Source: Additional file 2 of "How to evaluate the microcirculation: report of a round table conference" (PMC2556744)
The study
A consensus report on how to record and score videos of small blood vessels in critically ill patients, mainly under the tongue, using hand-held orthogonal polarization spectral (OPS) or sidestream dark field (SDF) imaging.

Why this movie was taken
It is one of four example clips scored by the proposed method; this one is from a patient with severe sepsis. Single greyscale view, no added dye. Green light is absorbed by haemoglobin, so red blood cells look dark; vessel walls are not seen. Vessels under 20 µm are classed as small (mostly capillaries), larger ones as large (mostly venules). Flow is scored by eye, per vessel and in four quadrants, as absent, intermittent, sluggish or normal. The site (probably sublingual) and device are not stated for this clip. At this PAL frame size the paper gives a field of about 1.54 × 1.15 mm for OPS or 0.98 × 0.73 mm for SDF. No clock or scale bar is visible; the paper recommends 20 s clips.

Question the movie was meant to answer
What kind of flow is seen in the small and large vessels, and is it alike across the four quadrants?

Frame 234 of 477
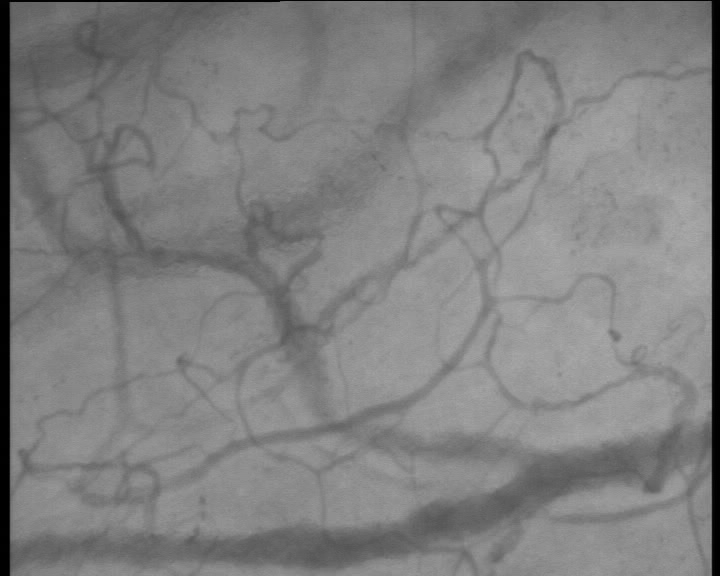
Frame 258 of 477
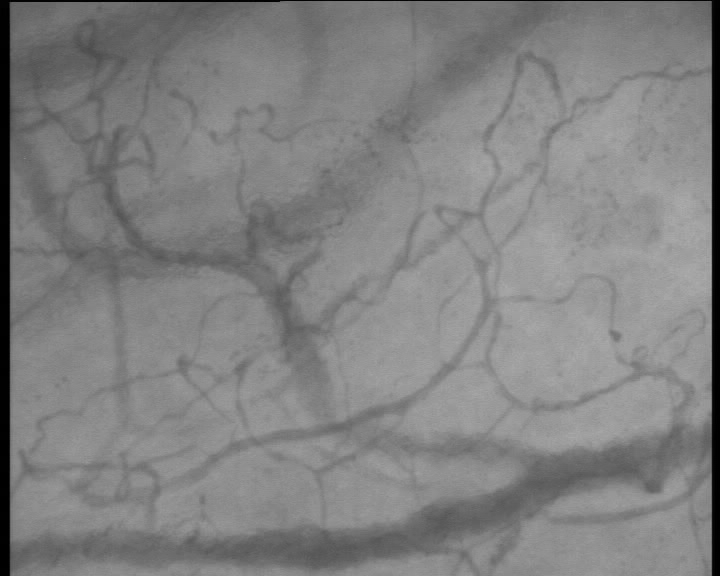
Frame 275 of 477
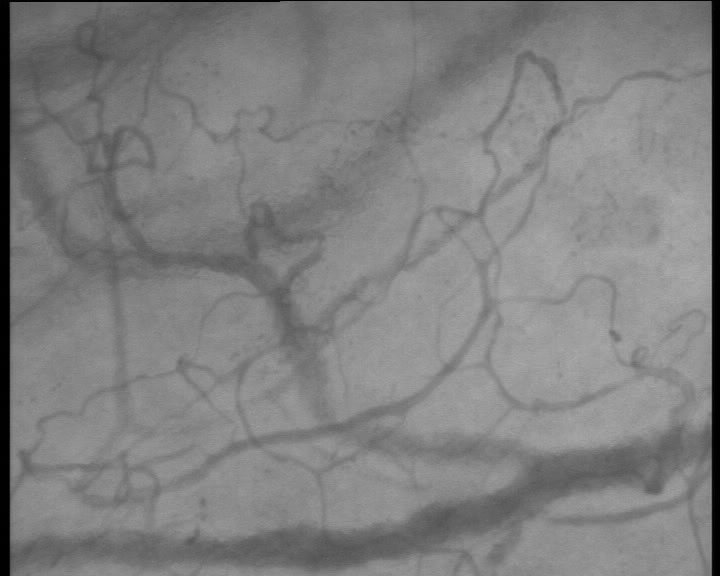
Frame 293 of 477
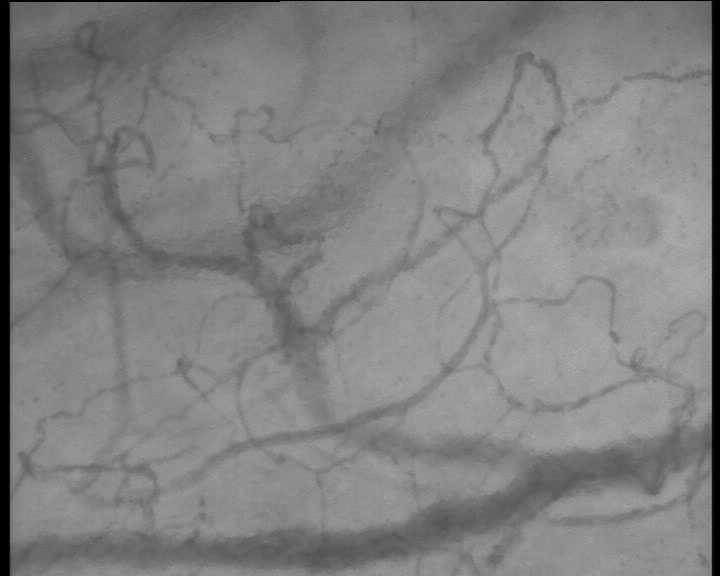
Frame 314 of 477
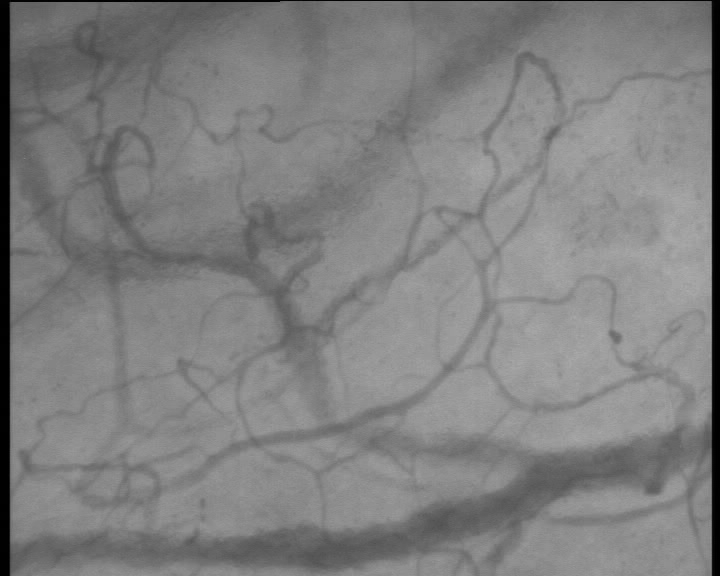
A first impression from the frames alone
A missing or weak beat is recorded by the capillaries. Seen: slow phases normally come 12 to 14 frames apart, but those near frames 270 and 296 are about two intervals apart, with only a weak quickening between. Columns throughout the bed become beaded (frame 293), then smooth again (frame 300), and the rhythm resumes in step. Established: a premature beat ejects little blood and can be followed by a compensatory pause. Inference: the clip contains one such beat, so capillary video may report rhythm faults. Scored over a short window, this could be mistaken for intermittent local flow.

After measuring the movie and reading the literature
An early, weak heartbeat briefly slows capillaries
In a roughly 19-second video of tiny vessels in a patient with sepsis, one pulse came early and almost empty, and in the pause before the next, strong pulse blood cells became unusually distinct in all ten vessels traced, visibly slowing in the few where speed could be followed and stopping for a moment in one.

No ECG or arterial trace exists, so cardiac origin is inferred, and there is one event in this clip.

The clip contains its own pulse recording. Blood entering the field darkens it, so mean brightness falls sharply once per beat, every 13.48 ± 0.18 frames. One pulse, near frame 283, differs. It comes 10.6 frames after its predecessor, has a quarter of the usual size, and is followed by a 15.3-frame gap and the largest pulse of the clip. Later beats return to the earlier grid within about half a frame, the error of the same forecast in ordinary stretches; the first beat after the pause is a frame early, which fits less well.

The cells respond. Columns normally blurred by speed become beaded. Texture in frames 290-298 is raised in 10 of 10 vessels at once; no other window exceeds 4 of 10. In two vessels, however, other windows are more textured. In the top-right capillary, columns slow from about 10 pixels per frame to zero in six frames, then jump away. The other vessels trackable to the end of the pause still moved at about 3-7 pixels per frame. The stop is not special to the pause: the winding capillary and one loop limb nearly stop before some ordinary pulses. 

There are no repeated frames, shift is under a pixel, and 28 tiles change together, although the weak pulse is more than 2 SD small in only 17. Local vasomotion or plugging would not be synchronous. A poorly filled premature beat followed by a pause and a stronger beat fits best. Ventricular origin is only moderately favoured.

A second sepsis clip gives a graded check. S3 has an irregular pulse, and over 31 intervals longer ones end with a sharper image (rho 0.72) and a larger next pulse (rho 0.71). Drift and thick vessels prevented a clear demonstration by tracing. S1 and S4 show no clear equivalent.

The source paper does not discuss rhythm in the passages found, and none of its three figures plots flow over time. Its rule requires no flow for at least half the time, so mis-scoring is a concern only for a very short excerpt. The pulse signature is known from photoplethysmography; rhythm-driven low flow in small vessels has been modelled. What remains new, within a limited open search, is watching one such beat in individual human small vessels. 

Next: record ECG, pressure and faster video together, and ask whether the same capillary stops first at every pause.

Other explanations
Atrial premature beat (0.3): usually resets the sinus node; the kept phase argues against it, but the 1-frame early beat and lack of ECG leave it open. Probe pressure or tissue movement (0.03): shift over 270-314 spans 0.8 by 0.25 px, and it would not give an early weak pulse and then restore the beat grid; contact pressure itself was not measured. Dropped, duplicated or spliced frames (0.01): no outlier in frame difference (minimum 2.19, median 2.30), and columns decelerate smoothly. Breathing or ventilator effect (0.03): would change several beats gradually; neighbours are about 1.05 and 1.55. Local vasomotion or plugging (under 0.01): would not be simultaneous across the field. Exposure or lamp change (0.01): cell texture and speed changed with brightness; the border cannot test a lamp. Pulsus alternans (0.02): no alternation before or after.

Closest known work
Nearest, opened at passages: PMC6311160: phone photoplethysmography of bigeminy shows short coupling interval, lower amplitude and compensatory pause. Same pulse signature; no vessels or cells. What is left as new: seeing the same event in individual human small vessels on a hand-held clip. 
PMC4917883 (opened at passages): model of atrial fibrillation predicts beat-long low flow at arterioles and more variability distally. Same idea; simulated, brain. 
PMC10608205 (opened at passages): slower nailfold capillary flow in atrial fibrillation; average values, not single beats. 
PMC6584696 (opened at passages): automated red-cell velocity in hand-held videos; no arrhythmia in passages found. 
PMC4512989 (opened at passages): hand-held device validation; heart rate was recorded separately by plethysmography. 
PMC4898356 (search opening only): sublingual flow in pig cardiac arrest. PMC8540434, PMC5298731 (search openings only): ectopic beats in radial or wearable signals. Only open papers were searchable, by title and abstract.

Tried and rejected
A pause-only capillary stop: rejected, since two other vessels nearly stop before ordinary pulses. A second weak beat near 466-474: final interval 13.87, normal size, and a 2-3 px movement there. Automatic slow-column detection in the loop's right limb hits throughout the clip, so is not used alone. Fast vessels cannot be tracked in ordinary beats, so normal end-diastolic speed is unmeasured. Decay fits rest on seven points and are not claimed as a constant. Intermittent flow by the paper's rule: rejected. Clear cell slowing by vessel tracing in S3: not shown.

